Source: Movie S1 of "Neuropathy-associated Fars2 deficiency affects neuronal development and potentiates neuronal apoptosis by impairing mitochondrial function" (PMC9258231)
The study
The authors lower or remove Fars2, which encodes the mitochondrial phenylalanyl-tRNA synthetase, in mice, cultured neurons and zebrafish, and examine the nervous system and mitochondria. Human FARS2 variants are linked to epileptic encephalopathy and spastic paraplegia.

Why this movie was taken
It is the touch-response test on living zebrafish larvae 54 h after fertilization, dechorionated at least 3 h before. Three labelled panels sit side by side: Control-MO (standard control morpholino, 4 ng), ATG-MO (fars2 translation-blocking morpholino, 4 ng) and E3I3-MO (fars2 splice-blocking morpholino, 8 ng), injected at the one-cell stage. Each panel shows a group of larvae in transmitted light; no fluorescent marker is shown. The methods say fish were touched at least twice with the tip of a fine needle, at the dorsal tip of the tail or the trunk; the distance moved was judged against three body lengths. The exact fish line, frame interval, playback speed and scale are not stated, and no clock is printed.

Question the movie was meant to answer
How do larvae in each of the three groups respond to touch, and do the groups differ?

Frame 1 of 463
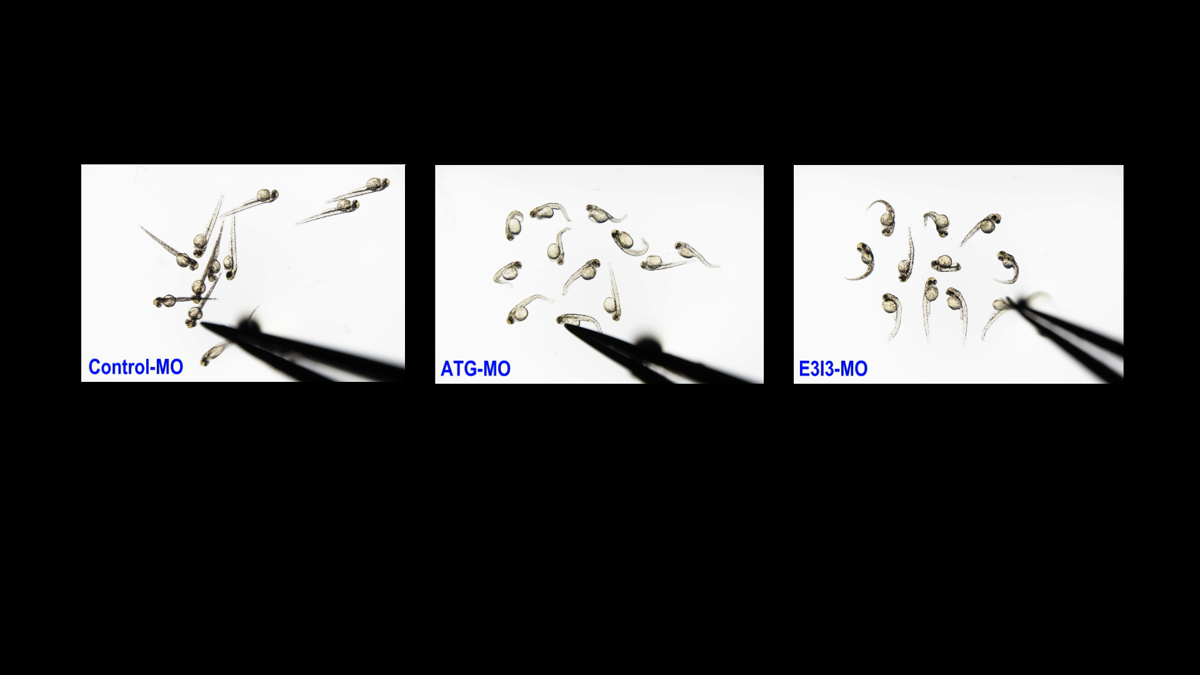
These larvae, about two days old, carry a complete touch-to-swim circuit, and the test probes whether it still works when fars2 is knocked down. In zebrafish generally, Rohon-Beard sensory neurons detect touch on the trunk and tail, and trigeminal neurons detect it on the head. They excite hindbrain and spinal interneurons, whose motor neurons bend the body away and then drive alternating tail beats. Fars2 loads phenylalanine onto mitochondrial tRNA, so its loss should limit synthesis of respiratory-chain subunits and starve neurons and muscle of ATP. The translation blocker can also silence maternal fars2 mRNA, whereas the splice blocker acts only on new transcripts.

All three groups have formed heads with pigmented eyes, trunks and tails, and still live off a large yolk. Control larvae have mostly straight axes, while many ATG-MO and E3I3-MO larvae have tails that curve, some into hooks. Two different morpholinos giving a similar shape fits fars2 loss, but morpholino toxicity or delayed development could contribute. A bent axis could also hinder swimming mechanically, even with intact sensation.

The instrument is already at or near a larva in each panel. Some controls lie apart from their group, perhaps after earlier swimming, but a single frame cannot show a response.

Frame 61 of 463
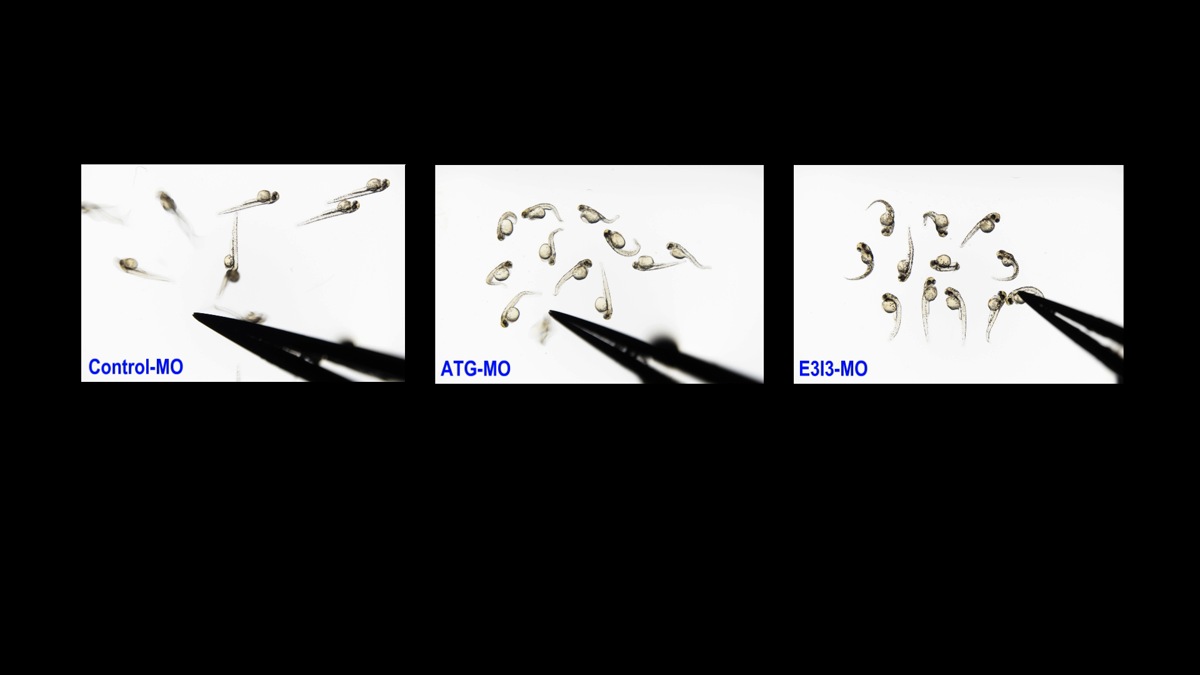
The control larvae now show a full escape. The two near the needle leave first, after the tip presses the head end of one. A tail tip then rests at the edge of view, so one of them probably stopped after about a body length. Once the tip rests on the main cluster, that cluster breaks up between two successive images, about six frames apart: some larvae are blurred by their own speed, one is at the edge of view, and others are gone. Touch is therefore reaching the motor neurons, and the trunk muscle can carry several fish a body length or more within one image step. Larvae that the needle did not reach probably fled when fleeing neighbours bumped them or stirred the water.

The probed ATG-MO larva coils tightly, head against tail, then opens again beside its neighbour less than a body length away. Touched a second time, it smears into a fan close to where it was, so it can contract strongly but has not swum clear. The E3I3-MO larva stays curved under repeated contact and slides only slightly, which the needle's push could explain. Untouched morphants stay put.

The ATG-MO coil suggests that touch sensation and the first bend survive in that fish and that propulsion is weak, perhaps from low ATP in motor circuits or muscle, or from the bent axis.

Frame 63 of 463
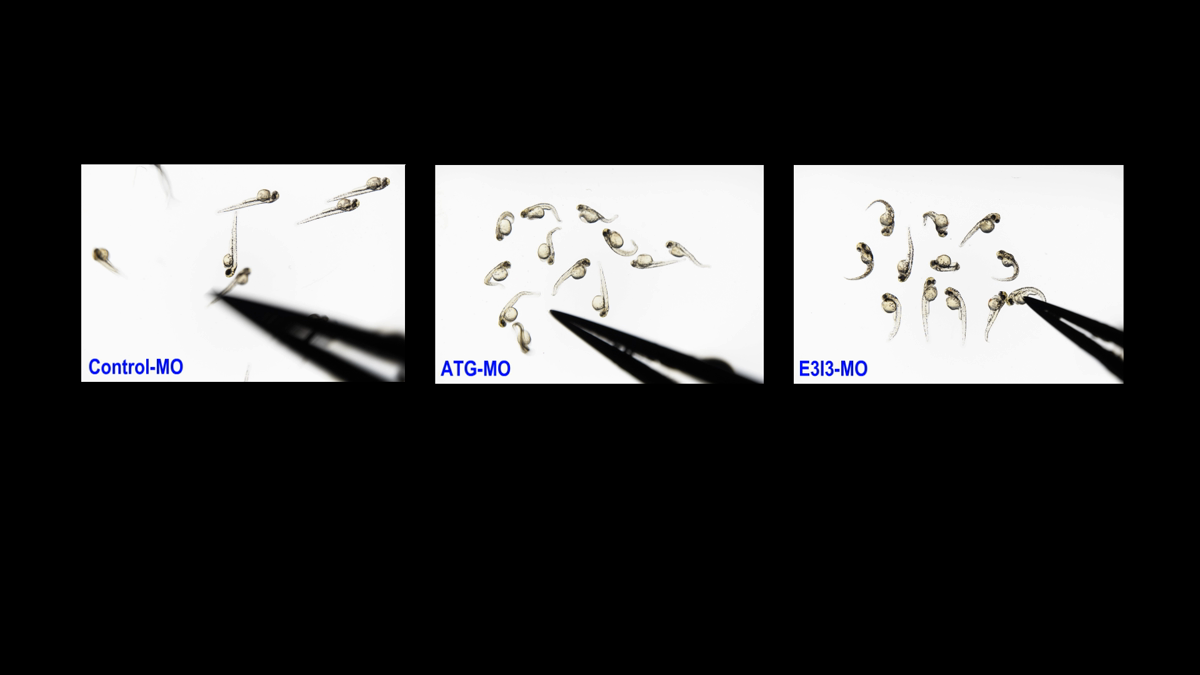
The probed ATG-MO larva completes a brief response that fails to become an escape. Blurred beside the needle two frames ago, it now lies sharply outlined with its tail bent, less than a body length away and close to a neighbour. The needle tip has not followed it, so its own muscle probably drove at least part of the move, supporting surviving touch sensation. What it lacks is distance: perhaps too few tail beats, too little force per beat, or thrust misdirected by the curved axis. These frames cannot separate those causes.

Control larvae are still travelling. One nears the edge of view, another has almost left it, and a third, with its tail at the needle tip, is soft in outline, perhaps because it has lifted off the bottom. Four others hold position, so the escape is not shared by every fish.

The E3I3-MO larva remains curled against the tip without a clear response, although two frames are too few to call it unresponsive.

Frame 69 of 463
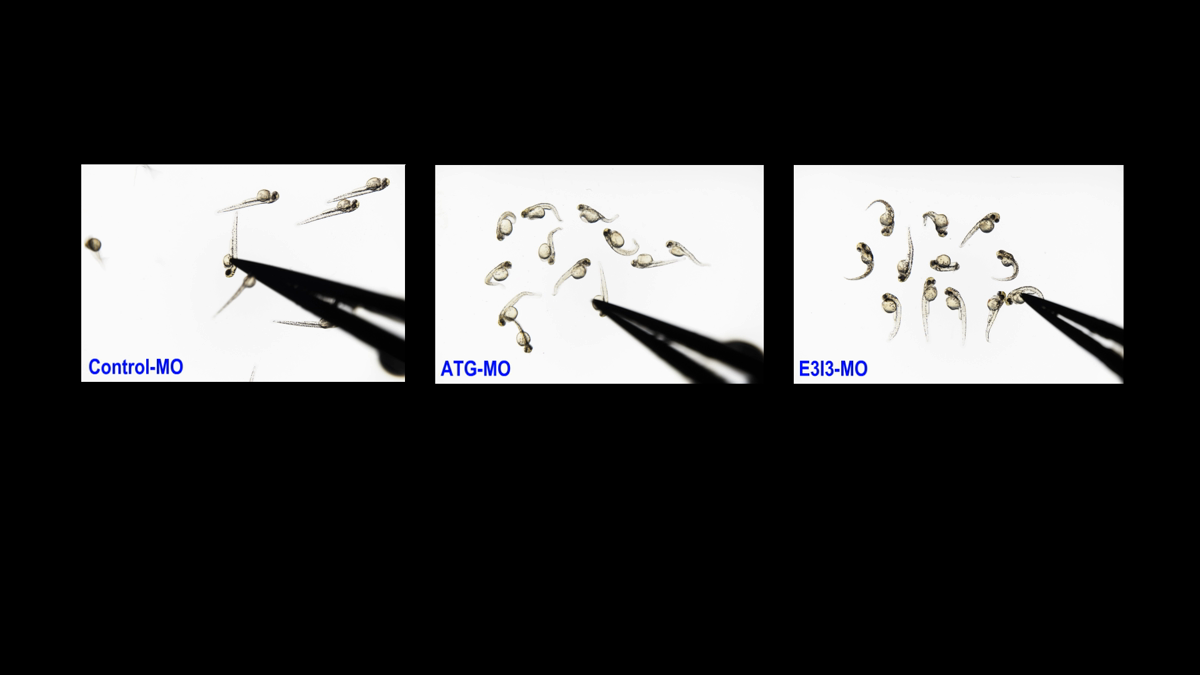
Control swimming outlasts contact, as expected when spinal circuits keep the tail beating after a brief touch, and the needle moves on to fish that have not yet left. One fleeing larva is down to a last faint trace of tail at the edge of view, and another has moved closer to the edge. The soft-outlined larva has turned and shifted only a little. The needle now meets the head end of a stationary control, where trigeminal neurons would detect touch, but no reaction shows yet. Another control lies sharply outlined under the shaft. It is most simply the larva that was blurred beside the needle when the cluster scattered, so its bout has already ended inside the field, and not every fleeing control swims out of view at once.

The earlier-touched ATG-MO larva has nearly straightened its tail without travelling further, probably as its muscle relaxed after that short bout. The needle has left it for the head end of a straight-tailed larva, with no visible response so far.

The E3I3-MO larva remains curled against the tip, extending its lack of a clear response.

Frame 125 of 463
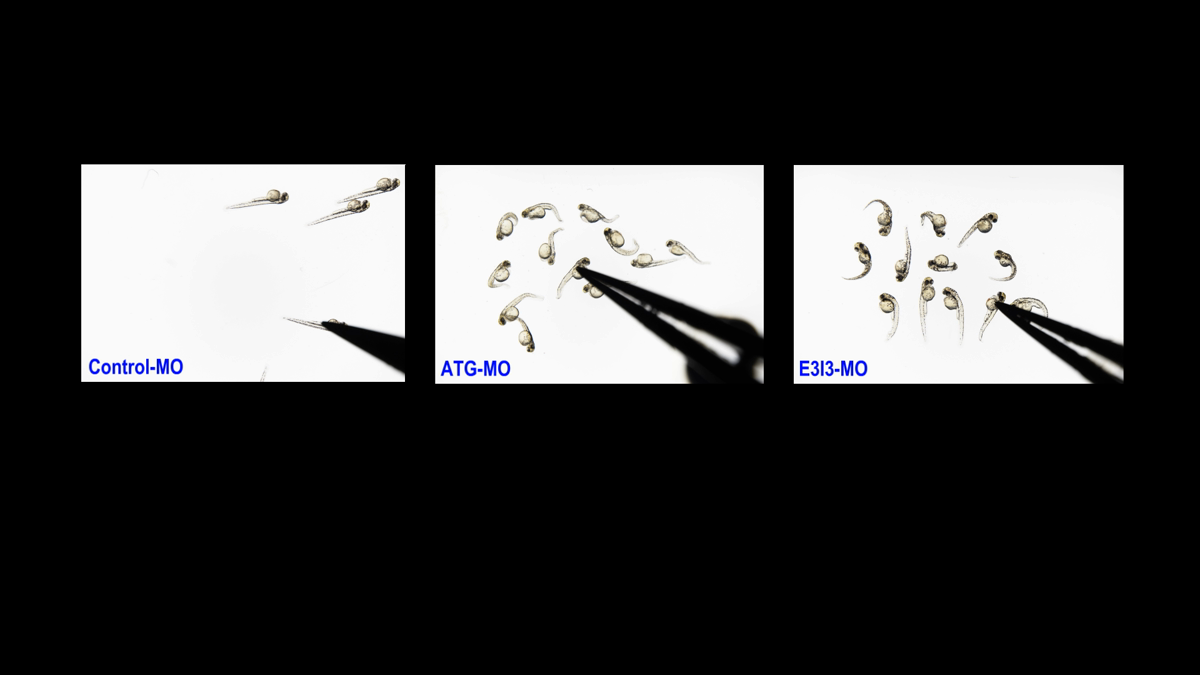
Touch drives control larvae into sustained swimming, while the ATG-MO larva moves without travelling. The control touched at the head end smears round into a curled trace and is gone in the next image, so its earlier stillness was not a failure to respond. The soft-outlined control leaves next. The fish near the edge turns back into view before disappearing, so a control can resume swimming well after its first bout. The needle now rests on the trunk of another control, with no escape yet.

The probed ATG-MO larva blurs and swings its tail round under repeated contact, and its head end shifts again later, yet it stays within about a body length. The needle may turn it passively, but the blur suggests its own contraction. That fits touch reaching the muscle with too little coordinated thrust, from weak motor output or weak muscle. The tail of this fish is straight, so a bent axis cannot explain its failure to travel.

The curled E3I3-MO larva shifts only slightly under prolonged contact, which pushing could explain. The needle has moved to a neighbour in both morphant groups, with no clear response yet.

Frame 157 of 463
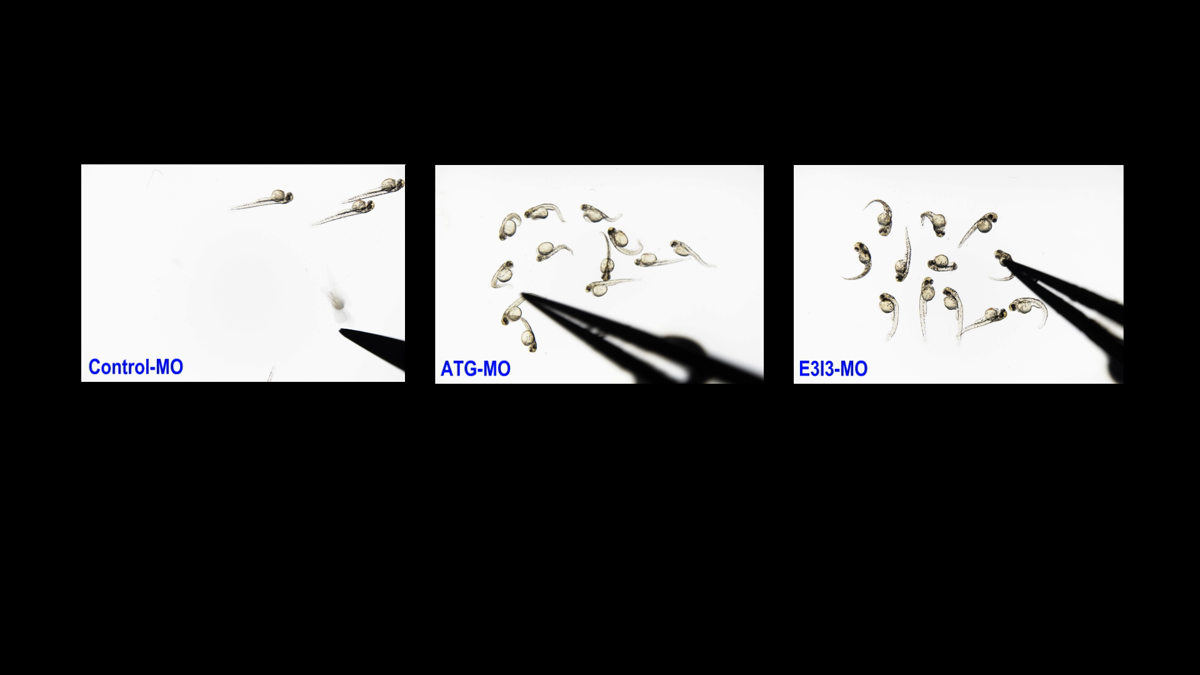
Touch still produces movement in all three groups, but again only the control turns it into departure. The control held its place during prolonged trunk contact, sliding slightly with the needle. It then blurs away from the tip with its body swung round, so the escape circuit fires late but forcefully. The three untouched controls stay put, which ties the swimming to touch.

The probed ATG-MO larva flips almost end for end in a fast, blurred turn, then lies still within about a body length. A neighbour the needle did not reach swings round too, probably struck or startled by it. A turn this fast argues for working sensation and a strong first bend; what is missing is the sustained tail beating that should follow. The needle then reaches two more larvae without clear responses.

The probed E3I3-MO larva blurs briefly and pivots beside its neighbour, the clearest movement in this group so far, though pushing could contribute. The next one stays curved under the tip.

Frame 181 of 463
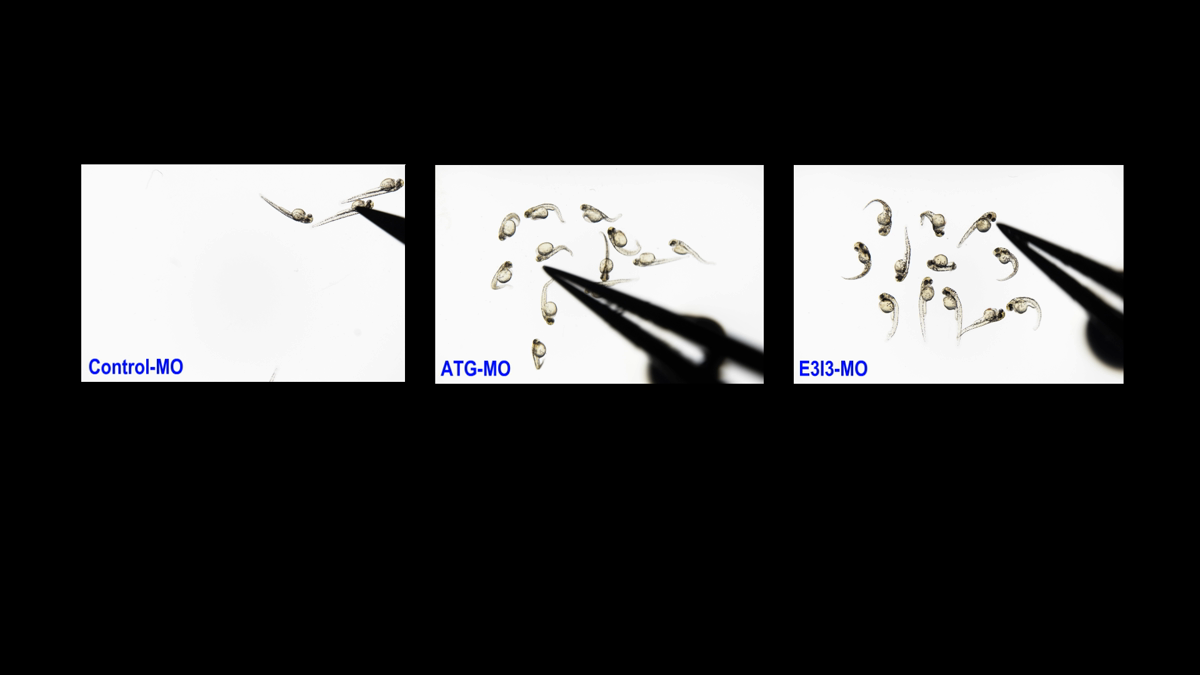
A single touched control now crosses the dish and sets off a neighbour, while the ATG-MO response again stays local. The control that had just left the needle covers more than two body lengths between two successive images, sweeps across the tail of an untouched larva and leaves the view. That larva then lies turned and shifted, either startled through its own touch neurons or simply knocked aside, supporting the earlier idea that fleeing fish disturb others. It then settles, and the needle reaches another control without a response yet.

Two ATG-MO larvae blur together as one is probed on the trunk. Both end up reoriented but within about a body length. The probed fish comes to rest with its tail extended, while its neighbour keeps its tail folded back against its body and is still changing posture. Contraction is thus available in more than one morphant, and in the neighbour the bend is released slowly; what fails is probably sustained, directed propulsion.

The E3I3-MO larva barely shifts under prolonged contact and keeps its hooked tail once released. Its weak output could reflect poor sensing, motor drive or muscle. The needle is now at a neighbour's head, with no clear reaction.

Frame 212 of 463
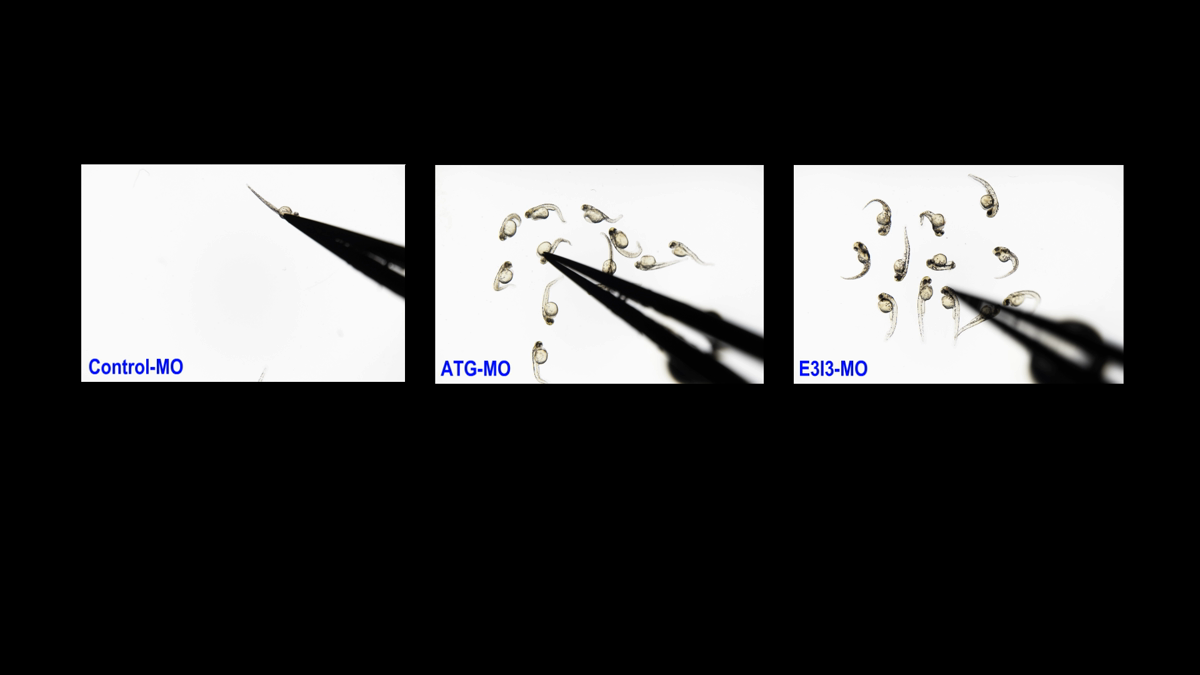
An E3I3-MO larva now gives this group's clearest active response, which shows that touch can still reach its muscle. It holds still through prolonged contact at the head, then blurs away from the tip and settles with head and tail reversed, roughly a body length or less away. The needle does not follow, so pushing explains little of this. The tail of an untouched, bent-tailed neighbour looks straighter at about the same time and then curved again, either a twitch or a distorted view near the instrument. Poor sensing therefore cannot account for every weak E3I3-MO response; as in ATG-MO, travel is what is missing.

The touched control blurs and leaves, and the fish beside it goes too, leaving one whole larva in view and the still tail tip at the edge. The whole larva slides tail-first as the needle presses its head but has not escaped.

The probed ATG-MO larva holds still under contact at its head and yolk, then folds its tail against its body and opens it again under the tip, without leaving. This is probably its own bend, though the needle could have rolled it. The larva below it, which had folded its tail earlier, meanwhile unfolds over several images, as a slowly relaxing bend would.

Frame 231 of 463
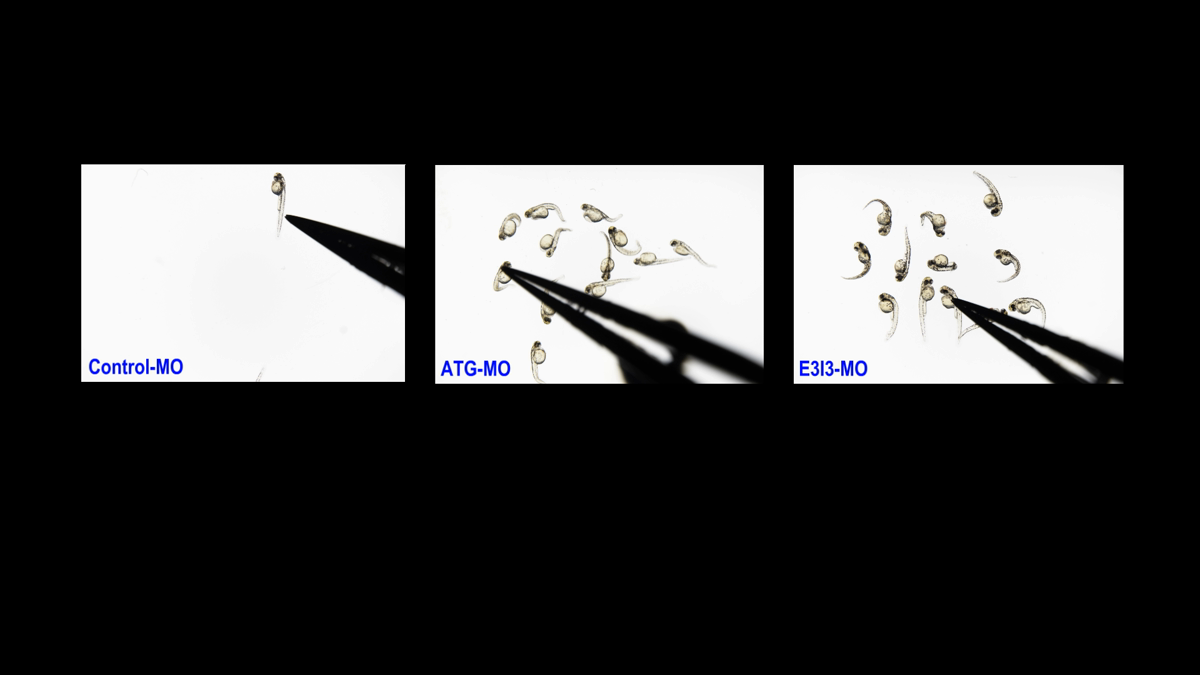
The last whole control larva in view shows the pattern of an escape from head contact: it turns away from the stimulus and beats its tail. It sits through prolonged pressing at the head, then blurs, its tail smeared into curved traces as if beating faster than the exposure. It ends straight, with its head now pointing away from the needle, but has moved no more than about a body length, so not every control touch leads at once to a long swim. The tail tip at the edge of view stays still.

The ATG-MO larva folds its tail against its body again, then extends it without travelling. The fold persists after the needle pulls away, which suggests a sustained contraction, with slow relaxation or no opposing beat, rather than swimming, and makes a passive roll under the tip less likely. The needle then reaches another larva's head, with no clear response.

The E3I3-MO larva under the tip holds still throughout, so responsiveness in this group remains inconsistent.

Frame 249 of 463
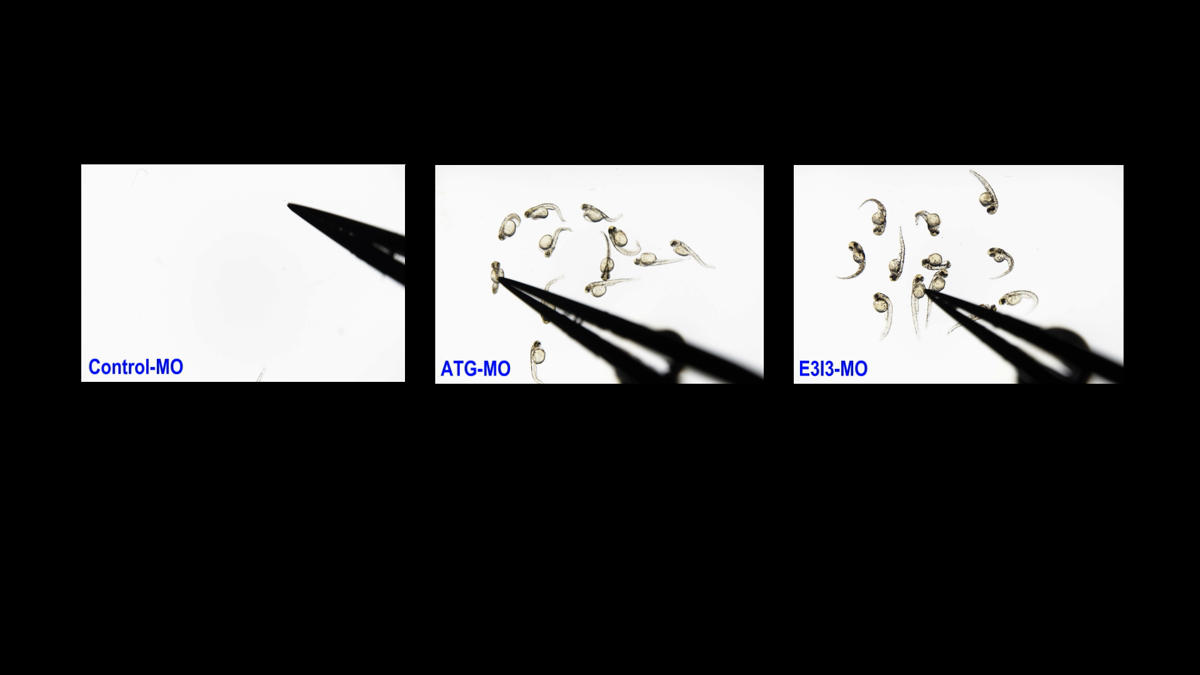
The same control larva that turned only briefly after head contact now makes a full escape when touched on its tail, so the short first bout was not a limit of its muscle. The needle rests against the tail, the larva then streaks past the tip with its body smeared, and it is gone within a few frames. Tail touch probably enters through Rohon-Beard neurons and engages sustained spinal swimming. The fish at the edge of view stays still.

The E3I3-MO larva that had held still under the tip responds late: it blurs away from the needle, then stops beside its neighbour, less than a body length off. Touch thus reaches muscle in a second probed fish of this group, but the bout dies out quickly. Renewed contact and a touch to the neighbour bring no clear response.

The probed ATG-MO larva blurs and reorients, yet settles close by with its body still compact. Contraction without travel again points to weak or poorly directed propulsion; its cause remains unresolved.

